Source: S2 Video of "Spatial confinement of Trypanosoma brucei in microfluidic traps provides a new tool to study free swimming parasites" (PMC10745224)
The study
The authors make PDMS-on-glass chips with several trap geometries and test how cultured procyclic (insect-stage) T. brucei behave in each, aiming to keep swimming parasites in view without gluing or embedding them. Procyclic cells are about 20-25 µm long and 2.5 µm wide, with one flagellum (two when about to divide).

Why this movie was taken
It belongs to the comparison of trap shapes and shows the rail design: parallel columns 2000 µm long and 70 µm wide, separated by 30 µm gaps, chip height 8 µm, seen from above. The idea was that friction along the cell's long axis might hold it. Parasites were loaded by hand. The strain is not given for this movie; it is probably the unmodified 2913 line. Single-panel grey transmitted-light (bright field) view, no fluorescent marker. The printed clock runs from 00:00:00 to 00:00:24, read as seconds, over 25 frames (about 1 s apart). No scale bar; objective not stated for this file.

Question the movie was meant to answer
How do parasites move and position themselves relative to the rails, and do they stay in view over about 20-30 s?

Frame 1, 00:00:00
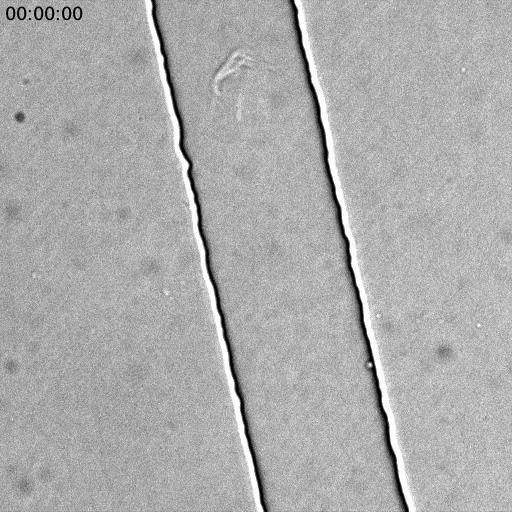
The system is a living procyclic *Trypanosoma brucei* swimming in a liquid-filled gap between two PDMS rails. The channel must be the 30 µm gap, since 70 µm columns would extend beyond the view on either side as the flanking areas do. In this species, one flagellum is attached along most of the spindle-shaped body, with its free tip at the anterior end. Dynein motors slide the axonemal microtubules, and bending waves, mostly running from tip to base, deform the whole cell and pull it forward flagellum-first; base-to-tip waves can reorient it. The subpellicular microtubule corset makes the body flexible but elastic. The rails test whether friction along the long axis can restrain this motor, yet the gap exceeds a cell's length and is over ten times its width, while the 8 µm height still leaves vertical room.

At the start, the parasite lies in the open channel, touching neither wall, with its body sharply bent and oblique to the rails. Its forked, doubled outline and the faint streak beside it probably reflect beating during the exposure and parts out of focus, though a second flagellum or second cell cannot be excluded. One still cannot show swimming direction, and I cannot confidently identify the anterior end.

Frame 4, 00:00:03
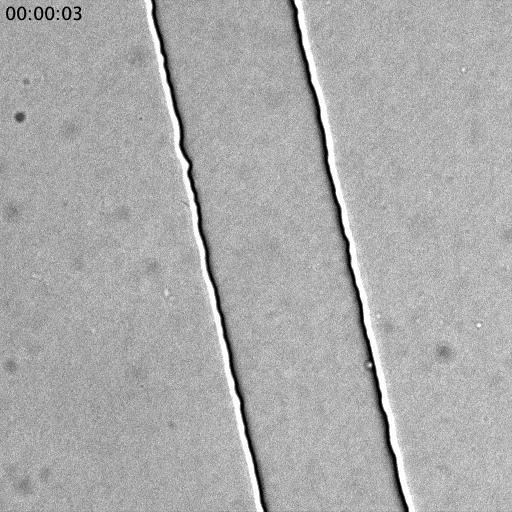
The parasite leaves this stretch of the open gap, probably by swimming, so the rails fail to hold it. By 00:00:01 only two faint, blurred traces remain between the walls, one at the edge of view and one reaching back roughly 10 µm from it; nothing is detectable at 00:00:02 or 00:00:03. Taking the gap as 30 µm, these traces lie roughly 8-13 µm further along the gap than the body did, and one is also 7-8 µm to the side. That minimum displacement is well within reach of a procyclic cell, whose path speed in culture averages about 20 µm/s (PMC9536576). Because the bent body started clear of both walls, it probably met only viscous drag from the medium, perhaps with some drag near floor and ceiling, and not the sidewall friction the design relied on. The rails limit sideways escape but leave the long axis open.

The blur suggests the cell also moved or tilted in depth, so it may have gone out of focus as well as out of view. Residual flow after hand loading could have helped carry it, and without a passive tracer in the gap I cannot separate the two. Whether both traces belong to one cell, and which end led, remains unresolved.

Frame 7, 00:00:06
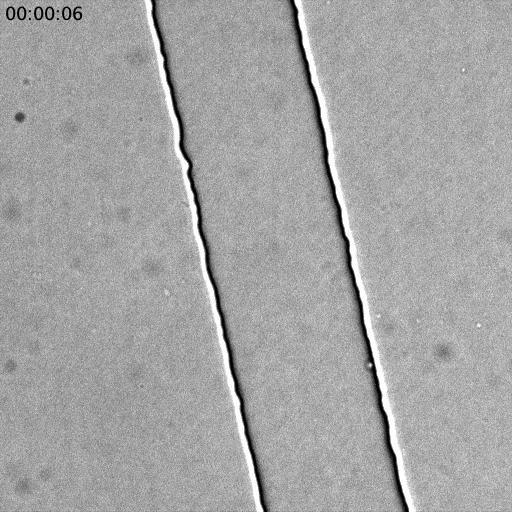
No parasite is detectable in this stretch of the gap from 00:00:03 through 00:00:06, so nothing shows the cell that left swimming back or another entering. Procyclic cells are known to alternate directional runs with tumbling and wave reversals that reorient them, so a return was possible. Four to five seconds without a visible one suggests that the cell kept going, turned around beyond the view or stalled there, although a cell far enough out of focus could go unseen. With the gap taken as 30 µm, only about 115 µm of a 2000 µm rail is visible, so a swimming cell can stay between the rails and still be lost to the observer within a few seconds.

The small particle on one wall stays fixed and is probably stuck debris, far too small for a whole trypanosome. Because it is attached, it cannot report flow. Nothing drifts through the gap either, but with so few suspended objects this neither shows nor excludes residual flow.

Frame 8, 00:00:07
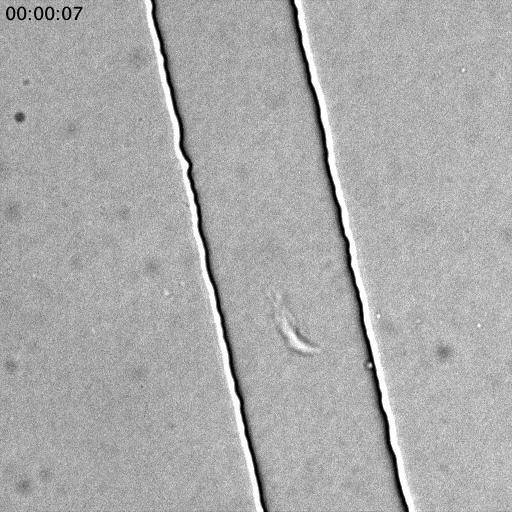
A trypanosome is back in this stretch of the gap, curved into a crescent and touching neither wall, so sidewall friction still cannot be acting on it. Whether the first cell returned or another arrived is unknown. With the gap as 30 µm, it measures about 18-20 µm, near normal procyclic length, its elastic body probably bent by the flagellar wave. The thinner, fainter end may be the beating anterior, partly out of focus, but I cannot confirm that.

To reach here from the nearest end of the visible channel within a second, its body centre had to cover about 40 µm and its far tip about 50 µm. Cultured procyclic cells average about 20 µm/s along their path (PMC9536576), with forward runs of up to 20-40 µm/s reported (PMC7987620), so this would be at or just beyond the fast end of swimming. Flow may have helped, the real interval may be longer than the clock implies, or the cell may have moved into focus from another depth, which the blurred traces at 00:00:01 make plausible. The earlier empty frames therefore do not rule out unseen crossings or out-of-focus cells.

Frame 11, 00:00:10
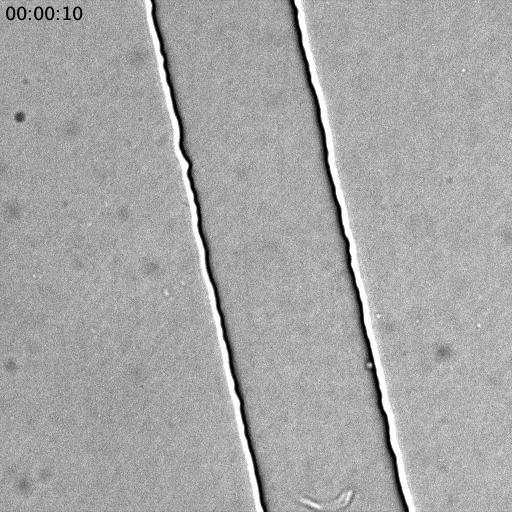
The parasite makes a directional run along the gap, leading with its tapered, fainter end, which strengthens the reading of that end as the flagellar anterior. By 00:00:08 its body has straightened from the crescent and lies roughly along the rails, as expected when tip-to-base waves drive forward swimming. With the gap as 30 µm, it moved about 50 µm in one clock second. That is somewhat faster than the 20-40 µm/s reported for forward runs of cultured procyclic cells (PMC7987620), so a vigorous swimmer helped by flow is plausible, or the true interval may be longer.

By 00:00:09 no cell is detectable in the gap. At 00:00:10 a trypanosome appears at the opposite end of the visible stretch, sharply bent and lying across the channel, clear of both walls. A return by the same cell would mean crossing the whole view, over 100 µm, within a second, so this is probably a second parasite if the clock is right. Its transverse bend could be a reorienting tumble, but one frame cannot show that. The rails still neither align nor hold the cells reliably.

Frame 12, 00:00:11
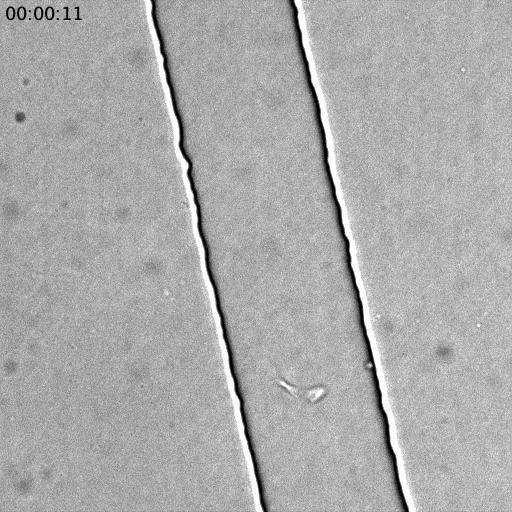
The parasite advances up the gap by about one body length, roughly 24 µm with the gap taken as 30 µm, yet it still lies bent across the channel instead of pointing along it. It keeps its lateral position, with about 8 µm or more of free medium on either side, so sidewall friction is still absent. A trypanosome pulled by its flagellum would normally lead with its anterior tip. This apparent broadside displacement, parallel to the rails and in the same direction as the previous run, therefore makes residual flow more likely. Beating could have turned the cell during the unseen second, so swimming cannot be excluded.

The bend has changed: one arm stays slender, while the other is now broad and loop-like. This probably reflects a flagellar wave folding or rotating the elastic body, with the faint middle out of focus. Two cells lying close together remain possible, and neither anterior end nor tumbling can be confirmed.

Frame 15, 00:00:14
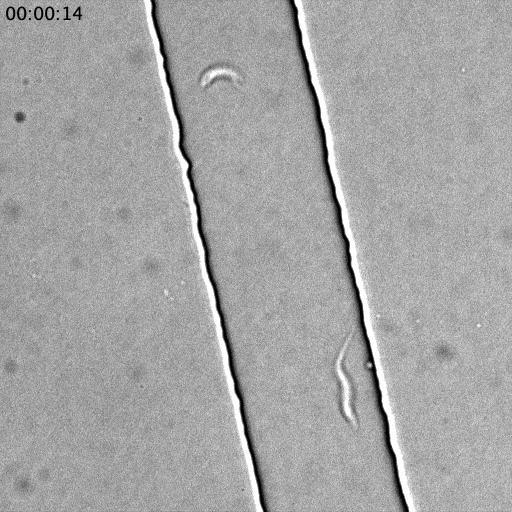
At least two parasites now share this stretch, and neither is restrained. The first travels up the gap at about 24 µm/s on average since 00:00:11, with roughly 18-29 µm covered in single seconds (gap taken as 30 µm), nearly parallel to the rails and clear of both. Its body changes from a faint fork that almost vanishes at 00:00:12 to a lengthwise hook and then a transverse crescent, probably because flagellar beating bends and rolls it through the focal depth. Its near loss of contrast shows that the depth of this chip can largely hide a cell, so the earlier empty frames may not have been truly empty. Progress despite this reshaping fits residual flow plus swimming, though swimming alone would suffice: forward runs of cultured procyclic cells reach 20-40 µm/s (PMC7987620).

The second parasite appears at 00:00:14 beside one wall, about 22 µm long and S-shaped, as a flagellar bending wave would make it. Its slender end, probably the anterior, points up the gap and comes within 2-3 µm of the wall without clear contact. If it entered from the nearer end, its tip covered about 40 µm within a second, so uniform flow alone could not explain both cells; it could also have been out of focus before. Its alignment could come from wall guidance, swimming or chance.

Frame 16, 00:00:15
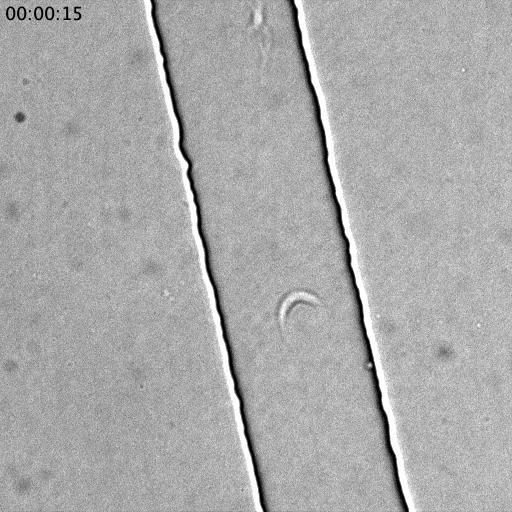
The second parasite moves away from the wall instead of being held or guided by it, so its alignment at 00:00:14 was brief. Taking the gap as 30 µm, its body centre moves about 20 µm up the gap and 7 µm inward, leaving at least 7 µm clear on both sides. Its S-shape has become a crescent, probably a single large flagellar bend of the elastic body, perhaps part of a reorientation. This pace matches the average path speed of cultured procyclic cells (PMC9536576).

The other cell lies at the end of the visible stretch, roughly lengthwise and partly blurred, as if rolled or tilted in depth. If it is the first parasite, it has crossed about 11 µm toward the other side, and its visible part lies only about 10 µm further up, a marked slowing. At its earlier pace the first cell would by now have left the view, so this could instead be a newcomer. If identity holds, the two cells shift sideways in opposite directions, which flow straight along the rails cannot explain. Active swimming and turning are likely, although a shared drift may add to the advance.

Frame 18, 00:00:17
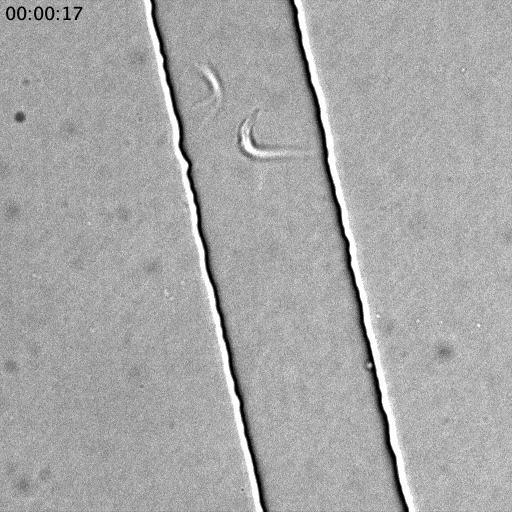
The two parasites now move differently, which argues against one uniform drift carrying both. With the gap taken as 30 µm, the second keeps advancing about 18 µm each second, almost parallel to the rails. The other, presumably the first cell, goes backward: by 00:00:16 its visible body lies at least 10 µm further down the gap and 5-6 µm inward, and by 00:00:17 it has made no further headway but shifts about 7 µm sideways, changing from a shallow S to a hook. This suggests active reversal and turning, though depth-dependent flow could contribute, and a newcomer could have replaced it between frames.

The advancing cell unfolds from a crescent into a J about 24 µm long, and its slender arm reaches within 1-2 µm of a wall. Any contact there does not stop it. It keeps nearly the same J at 00:00:17, slender arm still crosswise. Tumbling procyclic cells hold a bend of about 90° in mid-body and reorient quickly, while a reversed beat is known to give only slow backward swimming (PMC6737910). This cell's straight, brisk advance in a fixed orientation fits neither well, so some drift remains possible; one-second sampling cannot resolve the beat.

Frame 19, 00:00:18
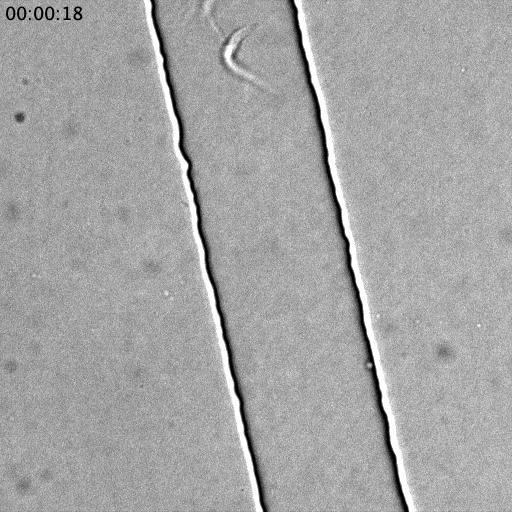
Both parasites now advance together along the gap, which partly restores the case for a shared drift. With the gap taken as 30 µm, the second cell moves about 19-20 µm, almost exactly parallel to the rails, close to its pace in the previous seconds. The other cell, presumably the first, heads up the gap again after its backward shift and is leaving view with a slender trailing end visible; it probably moved a similar distance, although its body is cut off. That backward shift still needs swimming, turning or depth-dependent flow on top of any drift.

The second cell keeps its bend, but its slender arm swings backward and now ends about 8 µm from the wall, so any contact was brief and did not hold it. If that arm is the anterior flagellar end, it trails, which favours drift, because a base-to-tip beat is known to give only slow backward swimming (PMC6737910); if the opposite end is anterior, forward swimming fits. The cells lie within a few micrometres of each other, but contact cannot be established.

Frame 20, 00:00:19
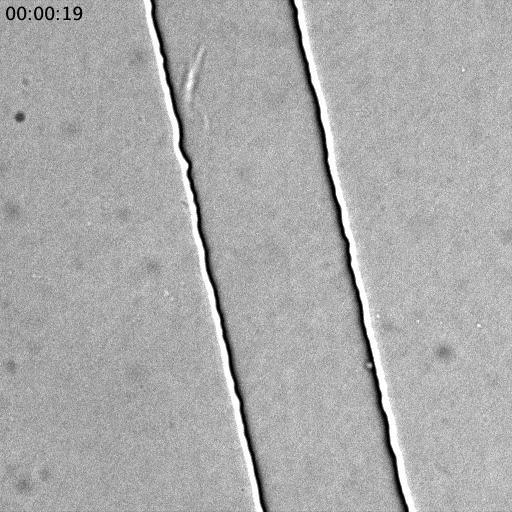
At least one parasite is probably moving actively here, because neither cell's position fits continued uniform drift up the gap. Only one clear body remains. If it is the second cell, it has stopped advancing and shifted about 10 µm sideways toward a wall (gap taken as 30 µm). If it is the first, it has come back more than 10 µm into view while the second left at its earlier pace. A wave reversal or turn could explain either case, but one-second sampling cannot identify the cell, and a newcomer is possible.

The visible body is now nearly straight, about 12-13 µm long and roughly 30° oblique to the rails. Because this is short for a procyclic cell, part of it is probably tilted out of focus; the faint streak beside its lower end may be that part, its flagellum or another cell. That end lies about 2-3 µm from the wall, without clear contact, so there is still no sign of frictional holding.

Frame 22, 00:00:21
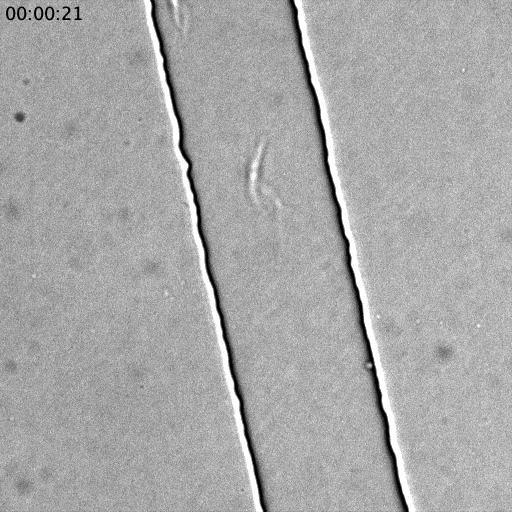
The parasite now travels back down the gap, opposite to the earlier advances. Taking the gap as 30 µm, its body moves about 17 µm between 00:00:19 and 00:00:20, including 6-7 µm away from the nearby wall, then about 8 µm by 00:00:21, ending near mid-channel. These speeds fit flagellar swimming, and a steady upward drift cannot explain them, although a reversed flow remains possible. The body axis swings about 50° and then most of the way back, as a beating flagellum could rock the cell.

The lower end leads and is forked in both later frames; the faint streak at 00:00:19 may be the same feature. It is probably the anterior with its flagellum blurred or partly out of focus, but a second flagellum in a cell nearing division, or an overlapping cell, remains possible.

Another parasite's slender end enters view behind it, near the wall, so at least one cell has returned or arrived. The rails permit turning in both directions and hold neither.

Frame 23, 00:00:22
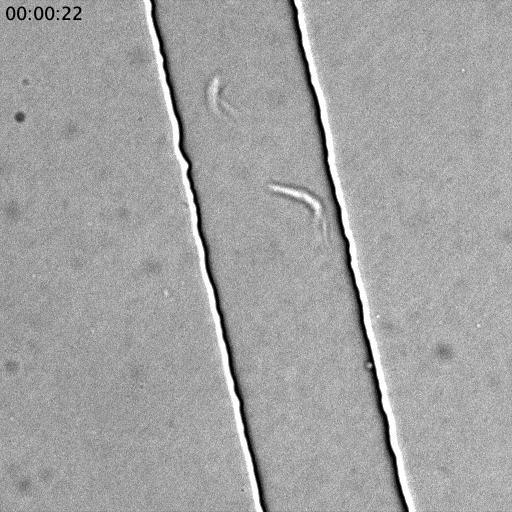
Both parasites now travel back down the gap, each led by its slender, faint end, which fits flagellum-first swimming. Taking the gap as 30 µm, the cell ahead moves about 7 µm along the rails and 8-9 µm toward the far wall, while the follower's leading tip advances about 20 µm and leaves the wall it was near. Reversed flow could contribute, but flow straight along the rails cannot explain these sideways shifts.

The cell ahead, about 20 µm long, has turned most of its body across the gap, while its faint front bends to run along the wall, 3-4 µm away. A large flagellar bend is probably steering it, though wall proximity could help; there is no visible contact. The follower shows only about 11 µm, so part of it is probably tilted out of focus.

The follower also has a forked leading end, while the other cell's fork has become faint parallel streaks. This favours beating or defocus over a second flagellum.

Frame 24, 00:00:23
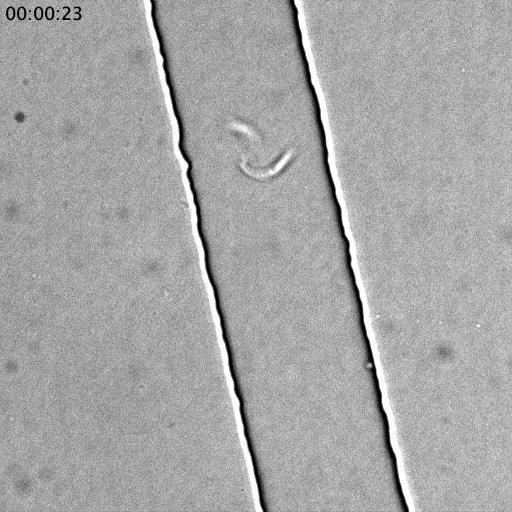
At least one parasite is probably swimming actively, because the two visible bodies have converged by moving in opposite directions along the gap, which neither uniform forward nor reversed drift can explain. Taking the gap as 30 µm, the simplest pairing has the follower continuing about 8 µm down while the cell ahead goes back up by about the same amount and 6-7 µm inward, leaving the wall it had approached. Swapping identities still gives opposite movements, at 17-19 µm/s.

In that simplest pairing, the cell ahead now forms a crescent with its faint, hooked end facing mid-channel, not along the wall. It has probably turned, perhaps through a wave reversal or tumble, although one-second sampling hides the beat. The other body shows only about 7 µm, so most is probably tilted out of focus. Contact is unproven, and both pieces could even belong to one coiled cell if the other has left. Neither piece touches a rail, so frictional holding remains absent.

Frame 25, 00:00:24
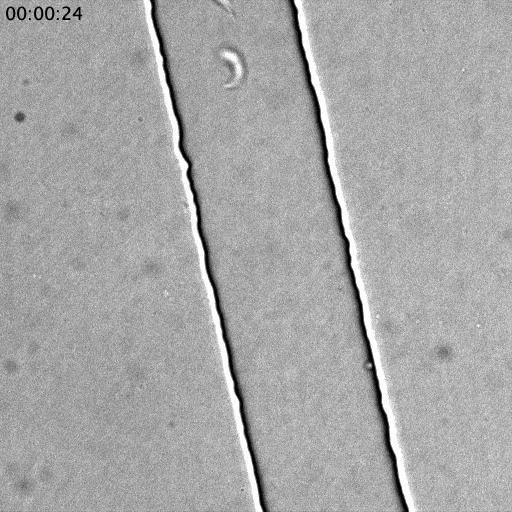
Both parasites now move back up the gap, so their convergence did not become a lasting meeting. Taking the gap as 30 µm, the order-preserving pairing has the crescent-shaped cell advancing about 23 µm and the other at least 26 µm, with only its slender end left in view. Swapping them would need about 14 and 36 µm, the latter near the top of the 20-40 µm/s reported for forward runs of procyclic cells (PMC7987620), so identities stay open, and a newcomer remains possible. This shared advance again allows for drift up the gap, with the earlier reversals added by active swimming and turning.

The remaining body curls into a tight crescent of only about 10 µm, probably because a flagellar bend has tilted part of it out of focus. Roughly 6 µm of clear medium now separates the two pieces, making a single coiled cell less likely.

The crescent lies about 10 µm or more from either wall. Over the 24 s the rails restricted sideways escape, but cells repeatedly left and entered the visible stretch, with no frictional holding seen.

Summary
Procyclic *T. brucei* swims by flagellar beating: dynein-driven waves along the attached flagellum bend the elastic body, and tip-to-base waves normally pull the cell flagellum-first. Here the parasites were repeatedly reshaped into forks, crescents, S-shapes and hooks, probably by this beating, which one-second sampling cannot resolve. One cell had left the visible stretch or its focus by 00:00:02, and no cell was detectable until a parasite crossed at 00:00:07-00:00:08, covering about 50 µm in a second (gap taken as 30 µm). After another frame without a visible cell, one entered bent across the gap at 00:00:10 and travelled up it at about 24 µm/s on average, nearly fading from focus at 00:00:12. A second joined at 00:00:14 and advanced at about 18-20 µm/s until 00:00:18, while the other visible cell, perhaps the first, backed down at least 10 µm by 00:00:16 and shifted sideways before heading up again. From 00:00:19 to 00:00:22 the cells in view turned back, at 00:00:23 two converged, and at 00:00:24 both moved up again. Most of these speeds lie within the 20-40 µm/s or less reported for procyclic swimming (PMC7987620). Active swimming and turning best explain the opposed and sideways movements, while residual flow may have added to the shared advances. Identities across gaps in view are uncertain.

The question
The movie answers partly. It clearly shows that these rails do not hold parasites by friction. Cells stayed mostly in open medium, lay at any angle to the rails (crosswise at 00:00:10, nearly parallel at 00:00:14), and moved on within a second of near-wall approaches (00:00:14-00:00:15, 00:00:16-00:00:18, 00:00:19-00:00:20). The walls limited sideways escape but left the long axis open. Viewing was unreliable: no cell was detectable at 00:00:02-00:00:06 or 00:00:09, yet at least one was visible from 00:00:10 to 00:00:24. The 8 µm height also lets cells slip out of focus, so an empty frame does not prove that no cell was there. No cell can be followed with certainty for all 24 s. The movie cannot separate swimming from flow, show floor or ceiling contact, or reveal how long cells remained in the whole 2000 µm rail.

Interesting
1. Bent cells advanced without pointing along their path (00:00:10-00:00:11, 00:00:16-00:00:18). This could mean drift, or rotation and beating between frames; a reversed beat fits less well, as it is known to give slow backward swimming (PMC6737910). Confidence is high for the postures, low for the cause. Passive beads and immobilised-flagellum or killed cells in the same channel would measure flow.

2. Parasites reversed direction along the gap (00:00:18-00:00:24, and probably 00:00:15-00:00:16). They may have turned, tumbled or switched to base-to-tip waves. Confidence is moderate that active motility contributed, low for which mechanism. Imaging at 100 frames per second or more with a labelled flagellum would show wave direction and which end leads. Mutants with altered wave propagation could test its role.

3. A cell lying 2-3 µm from a wall and nearly parallel to it moved inward within a second (00:00:14-00:00:15). Beating may push cells off walls, or this may be an ordinary turn. Confidence is low, from one event. Many tracked approaches in gaps of 5-30 µm, with depth-resolved imaging, would give wall residence times and departure angles.

